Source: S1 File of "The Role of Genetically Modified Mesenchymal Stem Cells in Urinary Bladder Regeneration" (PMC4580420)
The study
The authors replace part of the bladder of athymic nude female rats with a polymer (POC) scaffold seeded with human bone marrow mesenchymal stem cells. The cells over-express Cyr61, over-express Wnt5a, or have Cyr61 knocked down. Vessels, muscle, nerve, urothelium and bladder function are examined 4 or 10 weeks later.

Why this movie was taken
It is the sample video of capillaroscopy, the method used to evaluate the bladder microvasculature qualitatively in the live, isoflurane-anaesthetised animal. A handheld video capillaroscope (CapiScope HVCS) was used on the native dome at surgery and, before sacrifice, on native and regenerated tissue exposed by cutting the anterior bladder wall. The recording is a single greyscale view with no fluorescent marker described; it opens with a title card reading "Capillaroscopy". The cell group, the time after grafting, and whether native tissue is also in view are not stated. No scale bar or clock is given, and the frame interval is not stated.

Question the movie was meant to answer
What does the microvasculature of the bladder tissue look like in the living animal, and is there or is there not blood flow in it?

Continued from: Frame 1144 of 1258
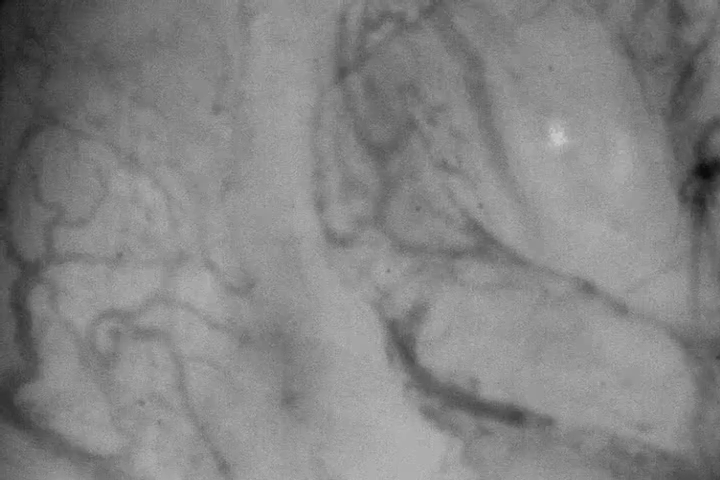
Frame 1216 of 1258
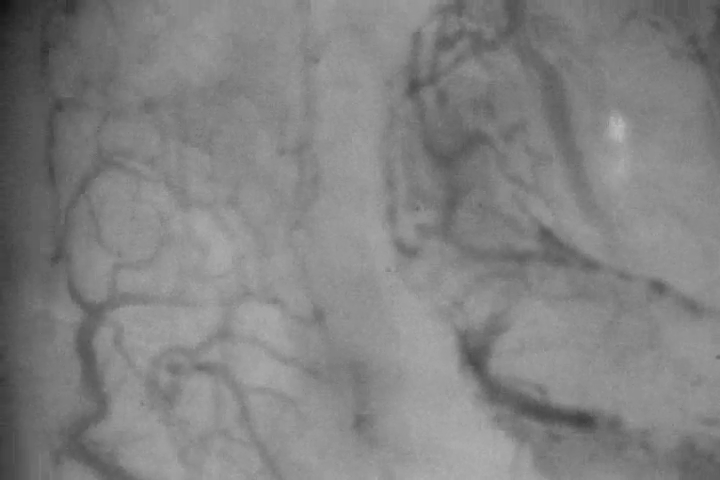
The circulation of the ten-week Wnt5a-over-expressing wall stays blood-filled and keeps its layout, with no vessel clearly opening, emptying or constricting as the wall slides mostly one way. The tissue is not quite rigid, however: the looped bed shifts farther along the mucosal fold than the branches across it. Soft mucosa probably yields or tilts under the handheld probe; a detrusor contraction is less likely, since neighbouring vessels within each side keep their spacing.

The drift and sharper focus strengthen the case for a connected drainage path. The winding edge vessel, probably a venule, continues well past its junction with the branches from the loops, and a long, fine vessel appears beyond it, so some earlier apparent sparseness was limited visibility. Across the fold, the pale areas remain poorly vascularised in view, and the abrupt dark segment keeps its forked end.

Dark knots on the converging vessel hold their positions, suggesting crossings, bends or stationary blood rather than travelling red-cell clusters. Flow is still unproven.

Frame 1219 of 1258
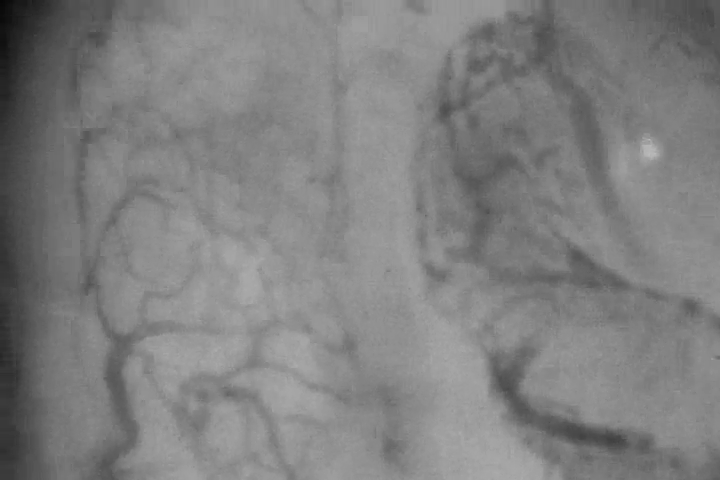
The bladder wall moves abruptly while its circulation stays blood-filled and unchanged in layout: over only three frames both vascular beds shift together, with neighbouring vessels keeping their spacing. The move is nearly rigid, so a jolt of the handheld probe or a breath explains it better than detrusor contraction. The bed beside the fold again travels slightly farther, which a small tilt or rotation of soft mucosa could produce.

The shift brings the top of the tangled plexus across the fold into view. Its short, winding vessels form a compact arch that meets the wide vessel alongside, suggesting that this vessel, probably a venule, drains the tangle. Such crowding could be remodelling growth or capillaries folded up in slack wall.

These frames are close enough together to improve the chance of tracking red cells, yet the forked segment and the knot on the converging vessel stay put relative to their vessels. Any faster flow would be lost in motion blur, so perfusion remains unproven.

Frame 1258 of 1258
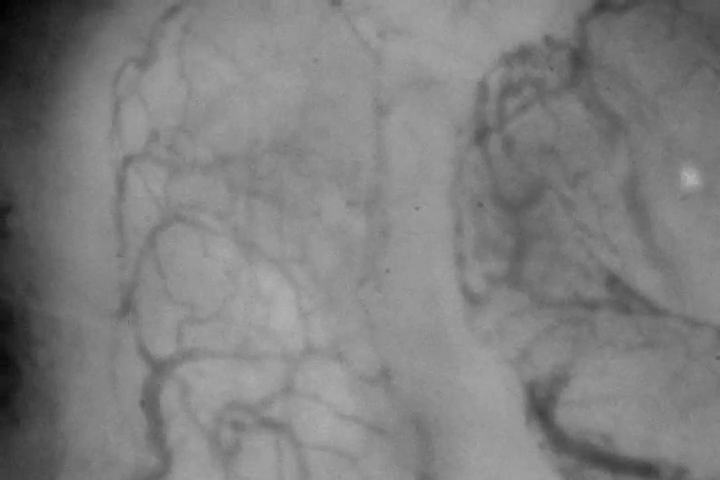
The wide vessel beside the tangled plexus, probably a venule, most likely keeps its blood column, although a pale gap seems to open in it. A diffuse pale patch keeps its place in the view while the wall slides under it: it first lies on the tissue next to the vessel, where it is brighter than its surroundings, then comes to overlie the column as the wall moves. The gap then shifts along the vessel with the wall's remaining drift, the stretch it leaves looking dark again as the next turns pale, and it is still present at the end. Reflected light from the probe or wet surface fits this better than compression, mural-cell constriction or a plasma gap carried by flow, none of which would follow a fixed place in the view. A small change in blood content under the patch cannot be excluded.

The wall moves quickly at first, then nearly settles, and both beds now travel together. Sharper focus extends the edge vessel into more closed loops and follows the venule beyond the tangle, so more of the bed is connected than it seemed.

The other blood columns keep their patterns, so nothing here shows red cells moving, and perfusion is still unproven at the recording's end.

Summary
The bladder's circulation holds blood in fine mucosal vessels that join wider collecting channels, visible because haemoglobin absorbs light. Seven walls are shown, each after its own label. The native plexus (frames 109–223) has thin, winding vessels, some meeting broader, probably venous, trunks. Four weeks after Cyr61-knockdown grafting (280–367), closed meshes join a winding trunk, with sparse areas between; at ten weeks (421–538), tributaries converge on one broad trunk and fine vessels occupy more of the tissue. With Cyr61 over-expression at four weeks (595–736), a wide trunk lies near coiled tufts and hairpin-like loops over pale tissue; at ten weeks (793–889), two wide vessels run among open, fine branches. With Wnt5a over-expression at four weeks (949–1084), vessels are slender and angular; at ten weeks (1144–1258), closed loops and a compact tangle lie either side of a probable mucosal fold.

Every wall drifted, from breathing or the probe, while its vessels kept their layout. In the last wall the two sides of the fold moved unequally, so the tissue is soft. A pale gap over one vessel (1225–1258) was most likely reflected light that stayed still while the wall slid beneath it.

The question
The movie answers the first half clearly: the microvasculature is a branching, blood-filled network in native wall and in all six grafted recordings. The labels do not say whether the grafted views show regenerated tissue.

Flow is not demonstrated. Dark and pale stretches inside vessels stayed fixed to the walls. Following 102 vessel stretches at every third frame found no consistently moving blood pattern; an artificial moving pattern was recovered in about three quarters of them, and poorly in the four-week Wnt5a wall. Faster or fainter flow would be missed, so this does not show stasis. Groups cannot be ranked from single, unscaled views.

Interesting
1. The four-week Cyr61-over-expressing wall carries coiled tufts and hairpin-like loops (595–736), whereas the four-week knockdown wall is a flat polygonal mesh (280–367). Strong local angiogenic signalling could produce tufts, but folded slack mucosa or a different site could too. Confidence is high in the difference between these views, low in its cause. Imaging matched sites in several animals, filled and emptied, then staining for CD31, Ki67 and pericytes, would separate these.

2. The ten-week Wnt5a-over-expressing wall packs short, winding vessels into a tangle beside poorly vascularised areas (1219, 1258). Cyr61 and Wnt5a regulate each other in retinal vessels (PMC5431199), so a similar form could share a mechanism with the Cyr61 tufts, or both could be folded capillaries. Confidence is high in the pattern, low in its meaning. Measuring both proteins around the tangles, with a control graft, would test it.

3. Small pale islands persist between channels joining the ten-week knockdown trunk (421–538). They could be intussusceptive pillars, or gaps between vessels crossing at different depths. Confidence is high that they persist, low that they are pillars. Confocal imaging of lectin-perfused vessels or corrosion casts would show whether tissue crosses a lumen.

